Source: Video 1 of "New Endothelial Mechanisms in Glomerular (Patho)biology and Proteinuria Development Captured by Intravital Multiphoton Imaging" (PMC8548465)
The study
A mini review of intravital multiphoton microscopy of the kidney in living mice. It considers how glomerular endothelial cells, and their interactions with podocytes and immune cells, relate to the function of the glomerular filtration barrier.

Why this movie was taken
It illustrates a model in which glomerular endothelial cells are injured with the laser. The recording starts at the end of the laser injury, so no pre-injury period is included. Circulating plasma albumin is labelled with Alexa Fluor 594 (red); red blood cells exclude it and appear dark. The glomerulus is the large round structure at upper right, surrounded by kidney tubules. The green and yellow signals are not explained for this movie; the review also shows mice with podocyte GCaMP5 (green, calcium) and tdTomato (red), but whether that line was used here is unsure. Single field; the printed clock runs from 0 to about 90 s. No scale bar is visible. The last frame is only partly scanned and mostly black.

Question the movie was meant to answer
What happens to capillary blood flow and to the distribution of labelled albumin in the glomerulus after endothelial laser injury?

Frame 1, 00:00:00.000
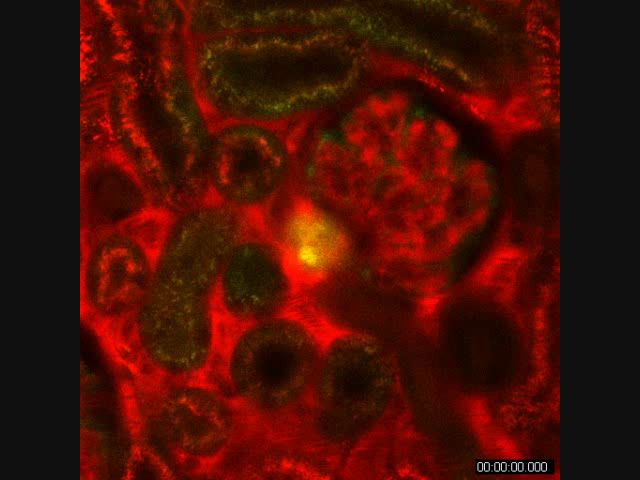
A glomerulus is filtering blood in a living mouse kidney. Its capillary tuft normally lets water and small solutes pass through fenestrated endothelium, basement membrane and podocyte slit diaphragms into Bowman's space, while cells and nearly all albumin stay in the blood. The filtrate then enters the surrounding tubules, and peritubular capillaries carry away what the tubules reclaim. The experiment asks whether laser injury to the endothelium disturbs flow through the loops or lets albumin escape.

Here, just as the injury ends, labelled albumin fills the loops, so plasma still occupies the tuft, and darker patches within them probably include red blood cells. One still frame cannot show whether that blood is moving. Bowman's space remains a dark crescent around the tuft, so no gross albumin leak is evident. Albumin signal along the inner borders of some tubules probably reflects uptake by proximal cells of the little that is normally filtered.

An intense mixed-channel glow sits just outside the tuft, possibly near the vascular pole. It may be laser-damaged, autofluorescent tissue, but its identity is unconfirmed. Weak green-channel signal at the tuft edge lies where podocytes sit, though the reporter is uncertain. Without pre-injury frames, this is not a true baseline.

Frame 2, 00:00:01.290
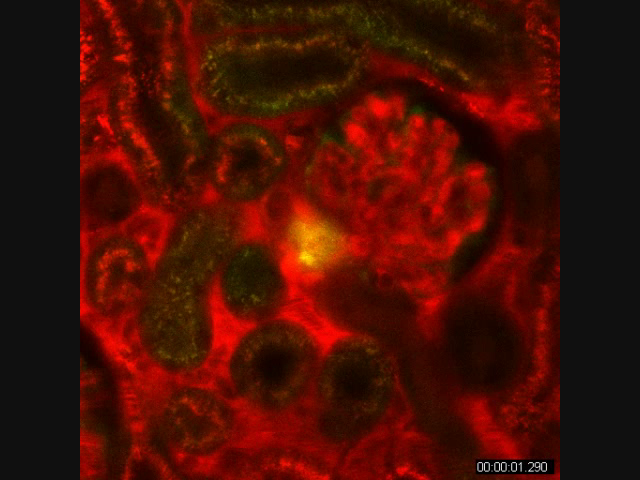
The tuft's loops hold more albumin signal 1.3 s after injury, most clearly in the peripheral loops facing Bowman's space, while some neighbouring peritubular vessels look unchanged or dimmer. One possibility is that the plasma-to-red-cell mix inside the loops has changed: red cells exclude the dye, so a loop carrying fewer of them looks brighter. That could follow if injury altered how cells enter or leave the tuft. A small shift in tissue depth is equally plausible, since rounded profiles appear beside the tuft and at its lower edge that were not visible before, so this is not yet evidence of altered flow.

The filtration barrier still holds albumin on this scale: Bowman's space stays dark beside the brighter loops. The glow outside the tuft persists, slightly weaker, which fits lingering local damage more than a spreading leak, though its source remains unconfirmed.

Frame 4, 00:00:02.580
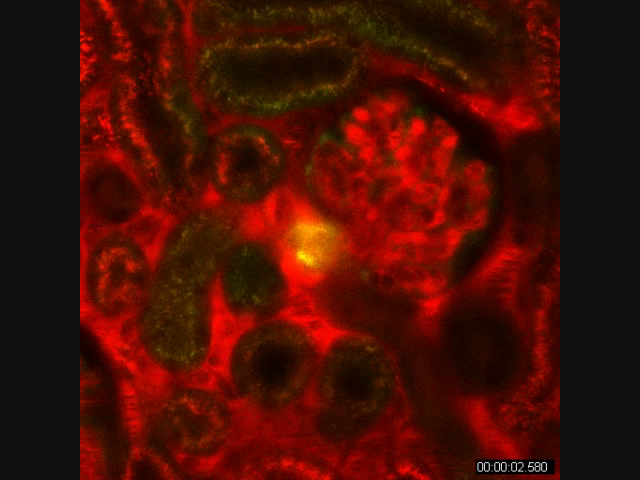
Blood inside the tuft is still rearranging 2.6 s after injury. Albumin-rich segments have changed place among the peripheral loops: some loop tips brightened into compact, smooth pockets while neighbours dimmed. Nearby tubules and Bowman's capsule keep nearly the same outlines, so a change in depth explains this less well than plasma and red cells being redistributed. The tuft therefore does not look fully stalled, although frames over a second apart cannot give flow speed or direction. The smooth bright pockets are probably plasma with few red cells, perhaps because cells are being diverted or held up elsewhere.

Peritubular capillaries outside the tuft show fine dark stripes, clearest beside its lower right edge, as expected when dye-excluding red cells pass during scanning. Blood is thus still moving downstream.

A vessel beside the glow now carries more albumin signal, but whether it is an arteriole is unclear. The glow itself has not spread, and Bowman's space stays dark, so no gross albumin leak is visible.

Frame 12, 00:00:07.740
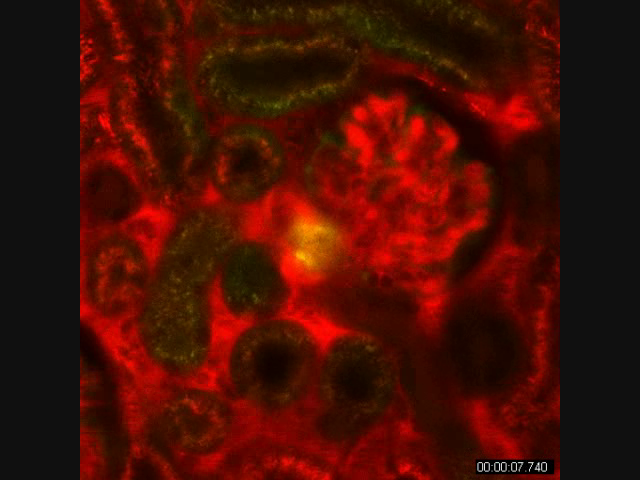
Plasma is settling in some of the tuft's outer loops while the rest of the tuft keeps changing. The compact albumin-rich pockets at the tip farthest from the glow stay in the same loops through these 5 s and broaden into near-continuous bright columns. Loops with brisk, normal traffic would be expected to mix red cells with plasma, so these segments are probably receiving few cells, perhaps because flow there is slow or the cells are held up upstream.

Deeper loops still change pattern from moment to moment, so some blood is moving. By 7.7 s their texture is more mottled and less streaked, which could mean slower red cells, but one frame cannot establish that. The fine stripes in the peritubular vessel beside the tuft are also less distinct now, hinting at slower flow downstream, or a slight focus change.

Bowman's space remains dark, so a flow disturbance without gross albumin leak still fits best. The glow has dimmed without spreading.

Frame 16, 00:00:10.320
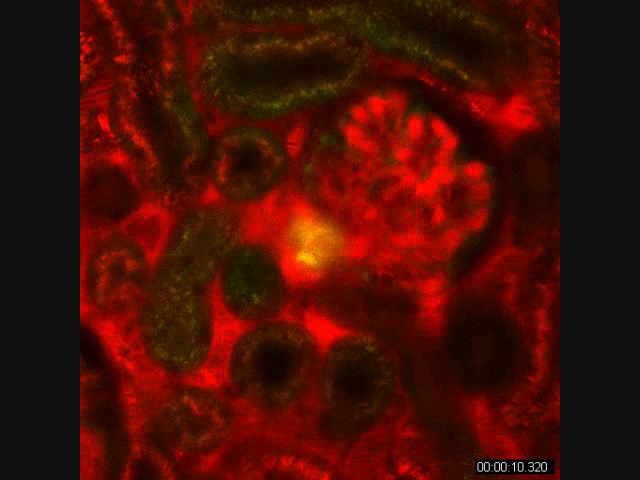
Blood keeps redistributing among the tuft's loops 10 s after injury, mainly in the deeper ones. A new albumin-rich cluster appears in loops deeper on the side away from the glow, and loops right beside the glow brighten too, while other loops do not. Plasma and red cells are therefore still being exchanged, probably unevenly, with some loops briefly receiving few cells. The broad columns in the tip loops also break into shorter pockets by 10.3 s, but those loops change in step with the neighbouring tubule walls, so breathing movement probably explains much of that. None of this gives flow speed, though it argues against a complete, lasting stall.

Outside Bowman's capsule, a small vessel between the tuft and a round tubule gains albumin signal and shows dark stripes, probably passing red cells. It may have refilled or moved into focus. Stripes also return at 9 s in the vessel below the tuft, weakening my suggestion of slower flow there.

The glow fluctuates without spreading. Bowman's space still looks dark, but its widest part is a shade brighter than in the first scans, which could be the first trace of leaked albumin.

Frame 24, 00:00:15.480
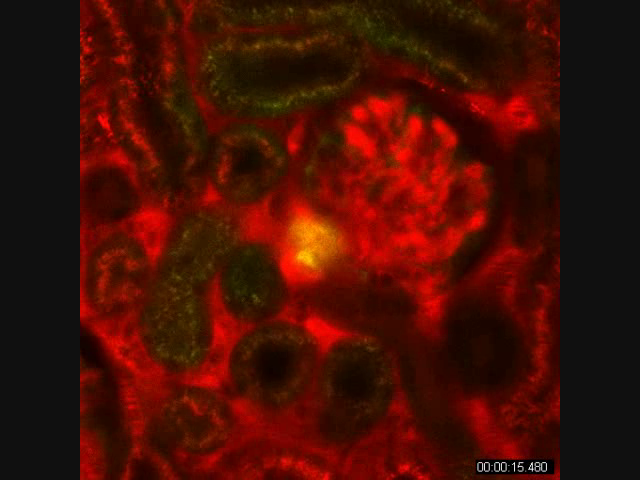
Plasma now outlines more of the tuft's inner capillary network, and blood there is probably moving more slowly. From about 11.6 s, the mottled inner loops sharpen into narrow, branching albumin-filled channels separated by dark gaps. The gaps could be red cells, or the mesangium and podocytes between loops. Slower cells would blur the lumens less during scanning, and fewer cells would let plasma fill them more evenly. Inner segments still differ between scans, so flow has not clearly stopped. In the tip loops, one elongated plasma pocket holds its place from 12.9 to 15.5 s, suggesting sluggish or cell-poor flow there.

Outside the tuft, the albumin-rich area beside the glow dims and a dark rounded profile appears at its edge, while the small vessel near the round tubule narrows and loses its stripes. Constriction or altered red-cell content could do this, but a slight depth shift could too, and could also sharpen the inner loops.

Albumin is probably starting to cross the filtration barrier. The wide part of Bowman's space brightens slightly but steadily, to about 1.4 times its level in the first seconds, while tubule lumens do not brighten. The amount is still small.

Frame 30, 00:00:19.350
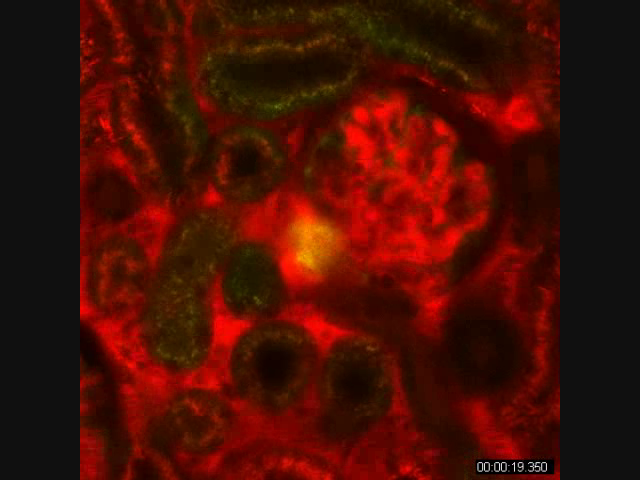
Albumin is probably leaking into Bowman's space: the wide crescent around the tip loops keeps brightening, to about 1.6 times its starting level by 19.4 s, while the lumens of nearby tubules do not. The signal is still only about a quarter of that in the brightest loops, so it is easily missed.

Blood in the tuft may be slowing further, because plasma now outlines the inner capillaries more persistently. Between 16.8 and 19.4 s the branching albumin-filled channels sharpen and brighten, most clearly in the half away from the tip loops, around distinct rounded dark gaps. Slow or trapped red cells could form some gaps, though others are probably mesangium or podocytes between loops. Plasma pockets in the tip loops still change shape, so complete arrest is not shown.

Outside the tuft, peritubular capillaries beside the elongated tubule gain albumin signal by 16.8 s, then look patchier by 19.4 s, suggesting blood there is still being exchanged. The small vessel near the round tubule fades further. Constriction remains possible, but a slight depth shift may contribute. The glow's bright core fades without spreading.

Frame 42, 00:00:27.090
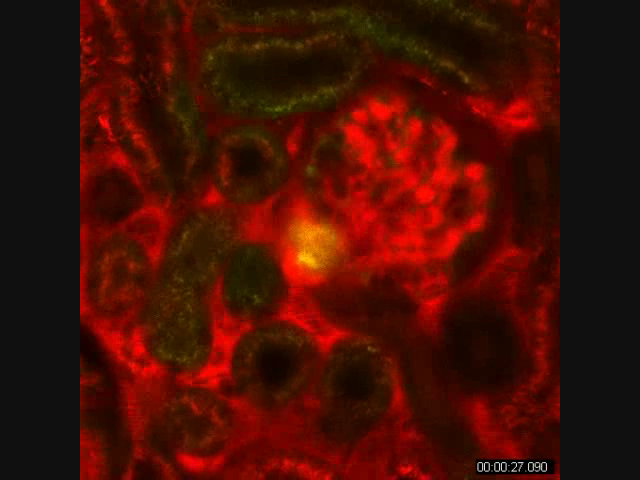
Albumin is now clearly entering Bowman's space. By 27.1 s the crescent carries a dim, even signal about twice its starting level, and it rises all along its width at once, while nearby tubule lumens stay dark. A leak across the injured filtration barrier fits this better than out-of-focus light from the loops, which brighten far less over the same 8 s.

Blood in much of the tuft appears sluggish, while vessels outside it still exchange cells. The branching plasma channels and most outer-loop pockets largely keep their positions from scan to scan, unlike the reshuffling of the first few seconds. The change is not complete arrest: an inner loop gathers albumin into a compact round pocket by 25.8 s that persists at 27.1 s, and an outer loop sharpens similarly. These are probably plasma-filled segments receiving few red cells. Steady, cell-poor flow could look just as constant, so speed remains unproven.

Peritubular capillaries between the tubules below the glow become patchier and dark-striped, consistent with red cells still passing there. The small vessel near the round tubule regains albumin signal from about 23 s, so any constriction was not lasting.

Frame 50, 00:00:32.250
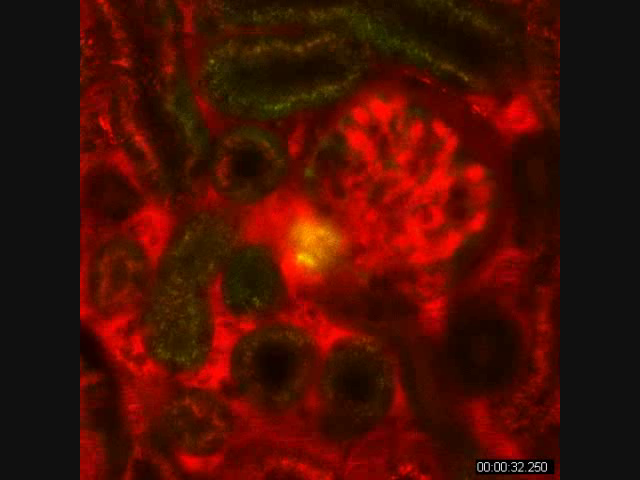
Blood in the tuft is sluggish rather than trapped: the compact inner plasma pocket I noted at 27.1 s has gone by 32.3 s, replaced by curved albumin-filled channels around dark gaps. Cells or plasma have therefore probably moved through that loop. Most tip-loop pockets hold their places, so exchange remains uneven. The loops at the tuft's lower edge fade, which could mean poorer filling or a slight depth change.

Albumin keeps accumulating in Bowman's space at a steady pace. The crescent reaches about two and a half times its starting signal, more than a third of that in the brightest loops, and nearby tubule lumens stay dark. It brightens evenly, with no front spreading from the glow, so the leak site cannot be placed.

Outside the tuft, albumin signal strengthens between the glow and the round tubule, most clearly from about 31 s. A vessel there may be refilling with plasma, but the diffuse border also allows a local leak into the interstitium around the injury. The same region brightened and dimmed earlier, which favours changing vessel content. A peritubular capillary farther from the tuft also fills more evenly with albumin, perhaps because fewer red cells occupy it.

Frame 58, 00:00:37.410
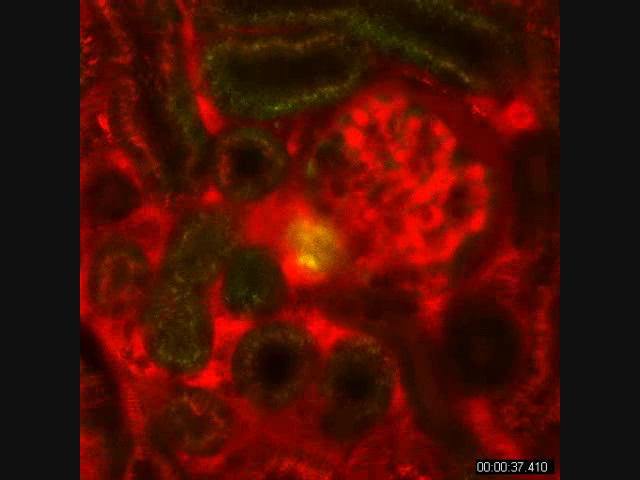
Albumin continues to leak into Bowman's space, whose even signal reaches almost three times its starting level by 37.4 s, about two fifths of that in the brightest loops. Nearby tubule lumens stay dark, so this is not a general brightening.

Blood outside the tuft is still exchanging within seconds, while the tuft itself changes more slowly. The peritubular vessel beside the elongated tubule fills almost evenly with albumin by 34.8 s, then turns dim and patchy by 36-37 s, probably as a plasma-rich stretch gives way to red cells. Another vessel, bordering the round tubule, fills from about 34 s and stays bright, so plasma reaches these capillaries unevenly but has not been cut off.

Within the tuft, several outer loops separate into smaller, rounded plasma pockets between dark gaps, while other channels largely keep their positions. The outer loops change in step with the neighbouring tubule walls, so breathing movement explains this better than red cells packing in.

The diffuse albumin between the glow and the round tubule keeps nearly the same extent, giving no support for the expanding local leak I considered at 32.3 s, though a small, stable one remains possible.

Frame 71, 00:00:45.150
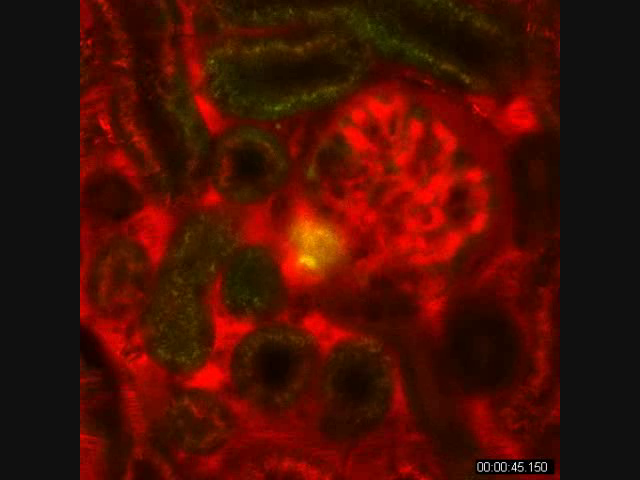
Albumin goes on filling Bowman's space. By 45.2 s its crescent carries about half the signal of the brightest loops, up by nearly a fifth over these 8 s, and the lumens of nearby tubules remain dark. The rise has been steady, as expected from a persisting leak across the barrier rather than one brief escape.

The case for a local leak into the interstitium weakens. The diffuse albumin between the glow and the round tubule narrows, and from about 44 s a dark rounded profile occupies part of it. Interstitial albumin would probably not clear this fast, so changing vessel content or depth is more likely.

Blood is still being exchanged downstream. The vessel between the dark round tubule and its neighbours shows stripes at 38.7 s, probably passing red cells, then fills evenly with plasma by about 41 s. The capillary beside the elongated tubule also refills.

In the tuft, rounded tip-loop pockets give way to narrower, elongated plasma channels, most clearly by 45.2 s. Tissue movement with breathing probably accounts for most of this, so it says little about flow.

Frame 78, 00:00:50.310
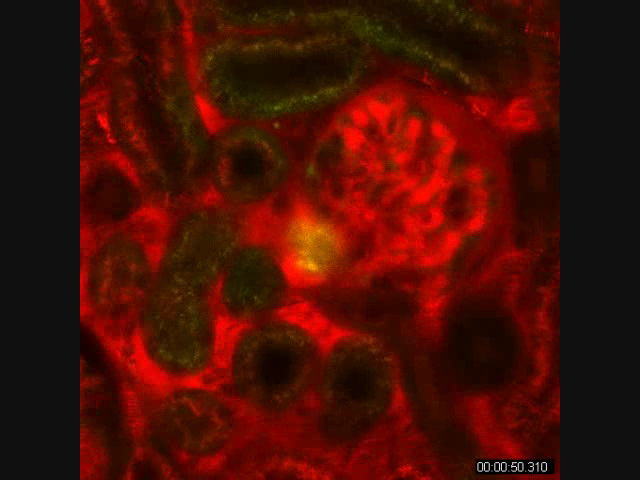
Plasma is spreading through the peritubular capillary that curves around the lower end of the elongated tubule. A compact albumin patch there lengthens by 46.4 s and joins a continuous bright band along the tubule by about 49 s. By 50.3 s dark gaps break one end of the band and dark streaks appear in the vessel beside the round tubule, probably red cells following the plasma-rich stretch. Blood therefore still reaches these capillaries, in uneven batches of cells and plasma, though the frames do not show which way it moves.

The tuft's capillaries change less. The inner albumin channels keep most of their layout, while the elongated tip-loop channels break again into rounder pockets by 50.3 s, most likely as the tissue moves with breathing. The glow's bright core fades without spreading.

Albumin is still leaking into Bowman's space. Its wide crescent now holds more than half the signal of the brightest loops, while nearby tubule lumens stay dark. The dye-filled space also begins to outline dark rounded bodies on the outer surface of the loops. They sit where podocytes do, so some dark gaps I took for red cells are probably podocyte bodies.

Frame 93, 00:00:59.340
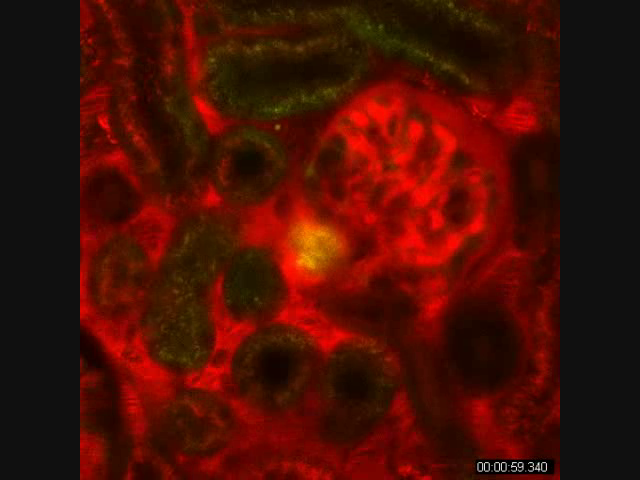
Albumin keeps entering Bowman's space at about the same pace as in the previous 30 s. By 59.3 s the wide crescent carries almost two thirds of the signal of the brightest loops, and it is even throughout, while nearby tubule lumens remain dark. A general rise in brightness or blur from the loops cannot readily produce this, so a persisting leak through the injured barrier is the likeliest cause. The leak site is not visible.

The loops nearest the glow lose plasma signal over the same period, while those farther away keep theirs. A dark rounded profile, much larger than a red cell, is taking shape between the glow and the tuft, and the one on the far side of the glow stays in place. Cells gathering at the injury, poorer filling of these loops, or a structure shifting into view could each explain them. In the tip loops, rounded pockets again join into curved channels, probably with tissue movement.

Peritubular blood keeps moving. Dark streaks cross the vessel between the round tubules from about 51.6 s, and the even plasma band around the elongated tubule is broken by dark, probably red-cell profiles by 59.3 s.

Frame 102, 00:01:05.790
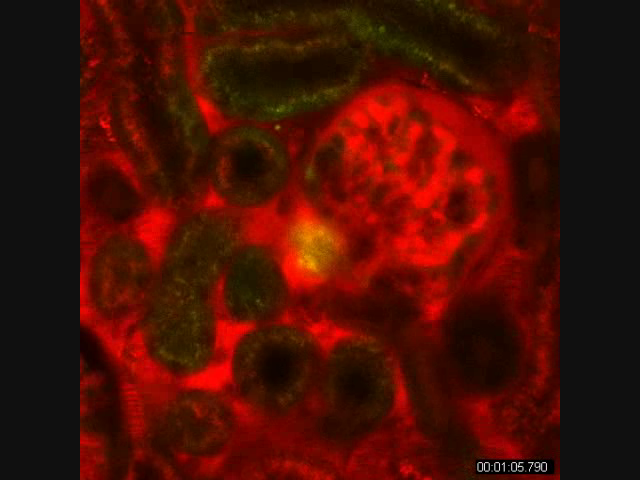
Albumin in Bowman's space is still increasing. The wide crescent beyond the tip loops is brighter and uniform by 65.8 s, at about two thirds of the signal of the brightest loops, while lumens of nearby tubules stay dark. This supports a continuing leak through the injured tuft, with little labelled filtrate yet visible downstream. Albumin in the urinary space between the loops may also be why neighbouring loops look less sharply separated.

Within the tuft, the curved tip-loop channels largely persist until about 64.5 s, then break into rounder plasma pockets. The repeated alternation follows movement of the surrounding tissue, probably breathing, so it is weak evidence for red cells entering. Between the glow and the tuft, the dark rounded profile deepens and holds its place, so it is more likely a fixed cell or structure than passing red cells.

Peritubular capillaries continue to exchange blood. Plasma replaces the dark, probably red-cell profiles around the lower elongated tubule by 63.2 s and stays there, and a capillary on that tubule's far side fills evenly by 65.8 s. A vessel farther away keeps its fine stripes, consistent with red cells still passing.

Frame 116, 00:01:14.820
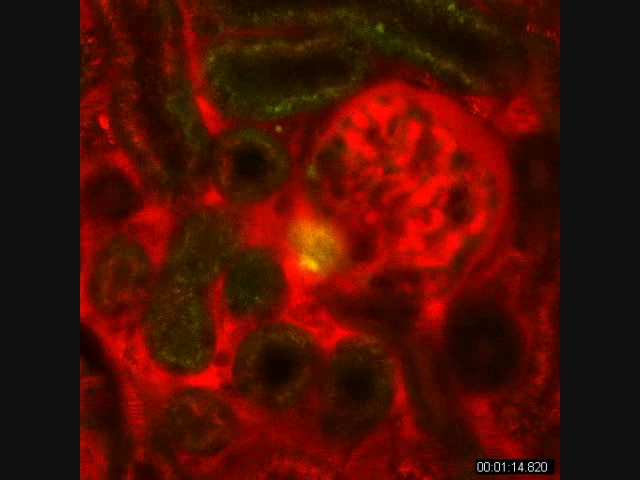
Albumin continues to collect in Bowman's space, though more slowly than before. The wide crescent beyond the tip loops stays evenly filled and reaches nearly three quarters of the signal of the brightest loops by 74.8 s, while nearby tubule lumens remain dark. The slower rise could mean that the leak is easing, that outflow into the tubule is catching up, or that the filtrate is nearing the plasma concentration; the frames do not decide. The leak site remains hidden.

The leaked albumin leaves dark bodies outlined along the outer surface of the loops, probably podocytes. Rounded and elongated plasma pockets still alternate among the outer loops in step with tissue movement, while the inner channels mostly keep their layout with small changes between scans, consistent with uneven perfusion rather than arrest.

Peritubular blood is still exchanging cells. The albumin-rich stretch along the elongated tubule breaks up around dark profiles, probably red cells. One rounded profile near its lower end stays from about 69.7 s, perhaps a slowed or adherent cell, though its identity is unknown. Farther away, the striped vessel loses its stripes by 74.8 s, which could reflect altered flow, fewer red cells or focus.

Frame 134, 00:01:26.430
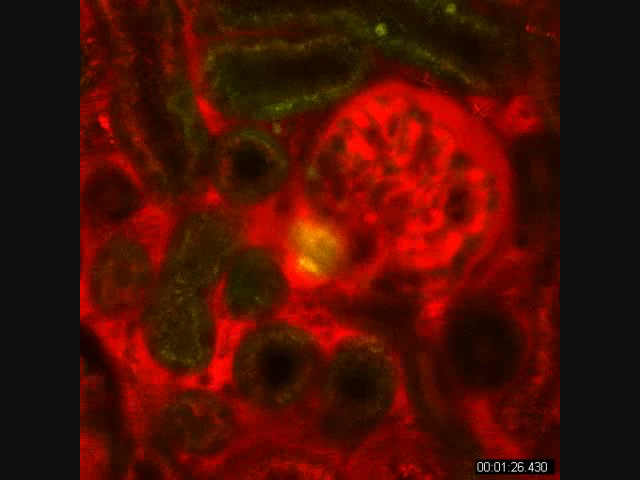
Albumin is still accumulating in Bowman's space, at a slowing pace. The wide crescent beyond the tip loops by 86.4 s has about three quarters of the signal of the brightest loops and approaches that of some neighbours, while nearby tubule lumens stay dark. Its even filling, around dark bodies that stay sharply outlined, favours a leak through the injured barrier over blur, although the leak site is still unseen. The dark lumens suggest little labelled filtrate has reached these segments, which may not belong to this glomerulus.

The tuft remains perfused: its plasma channels look finer and more mottled by 86.4 s, consistent with uneven exchange of red cells and plasma.

Peritubular red cells are still moving. The rounded profile near the elongated tubule leaves its place by about 78.7 s, so it was not firmly adherent as I had considered. Plasma then fills that stretch, while small dark profiles, probably red cells, appear at the tubule's lower end. A capillary on its far side alternates between stripes and even plasma.

In the tubules beyond the tip loops, two compact green-channel bodies grow brighter and larger. They may be cells or cell contents moving into focus, as the tissue there shifts slightly; their identity is unknown.

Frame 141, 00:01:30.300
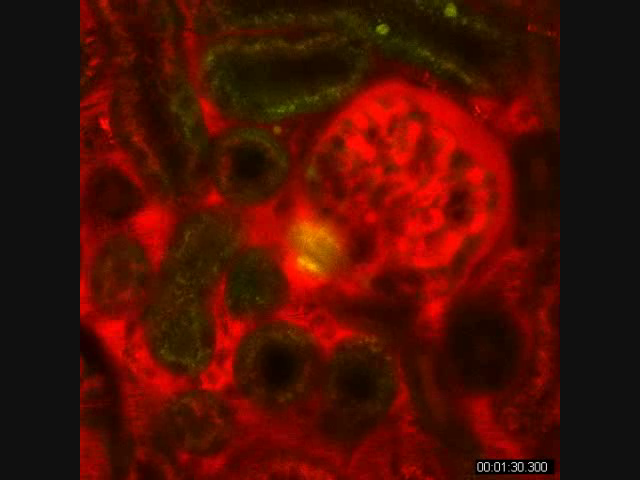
Albumin remains in Bowman's space at the end of this sequence, with little further rise over these 4 s. The wide crescent beyond the tip loops stays evenly bright and nearby tubule lumens stay dark, while the inner plasma channels and their dark gaps keep most of their layout. This still favours a leak through the injured barrier, probably with slow, uneven perfusion of the tuft, but without a pre-injury baseline or a visible leak site neither is proven.

Peritubular capillaries are still exchanging cells and plasma. Where plasma filled the stretch beside the lower elongated tubule, several small dark profiles, probably red cells, now break it up, with rounded, ring-like outlines at the tubule's lower end by 90.3 s. Their clear shapes suggest slow passage, or a pause, during scanning. Near the tubule's upper end, a streaky vessel instead fills evenly with albumin, so red cells are not accumulating everywhere.

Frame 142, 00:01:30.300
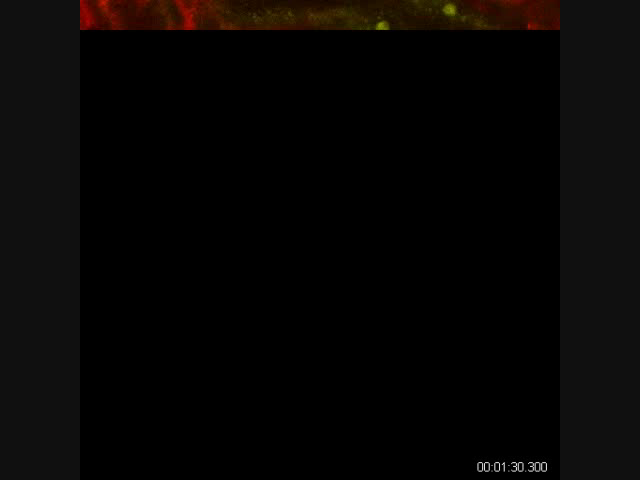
The glomerulus cannot be followed any further: recording stopped early in this scan, so the black area reflects missing data, not lost perfusion or albumin. The printed clock has not advanced either. In the thin strip that was scanned, vessels beside the tubules farthest from the injury still carry albumin, and the two compact bright bodies in the tubules between them are where they were in the last full scan. They had appeared there gradually as the tissue shifted slightly, so they may simply have come into focus; their identity is unconfirmed.

The last complete view therefore stands as the endpoint. Over about 90 s after injury, plasma and red cells kept exchanging unevenly through the tuft, probably slowly, while the albumin signal in Bowman's space rose from about 10 s, steadily at first and more slowly after about 60 s, to more than three quarters of that in the brightest loops. A leak through the injured barrier is the likeliest reading by far, although the missing baseline means its link to the injury rests on timing.

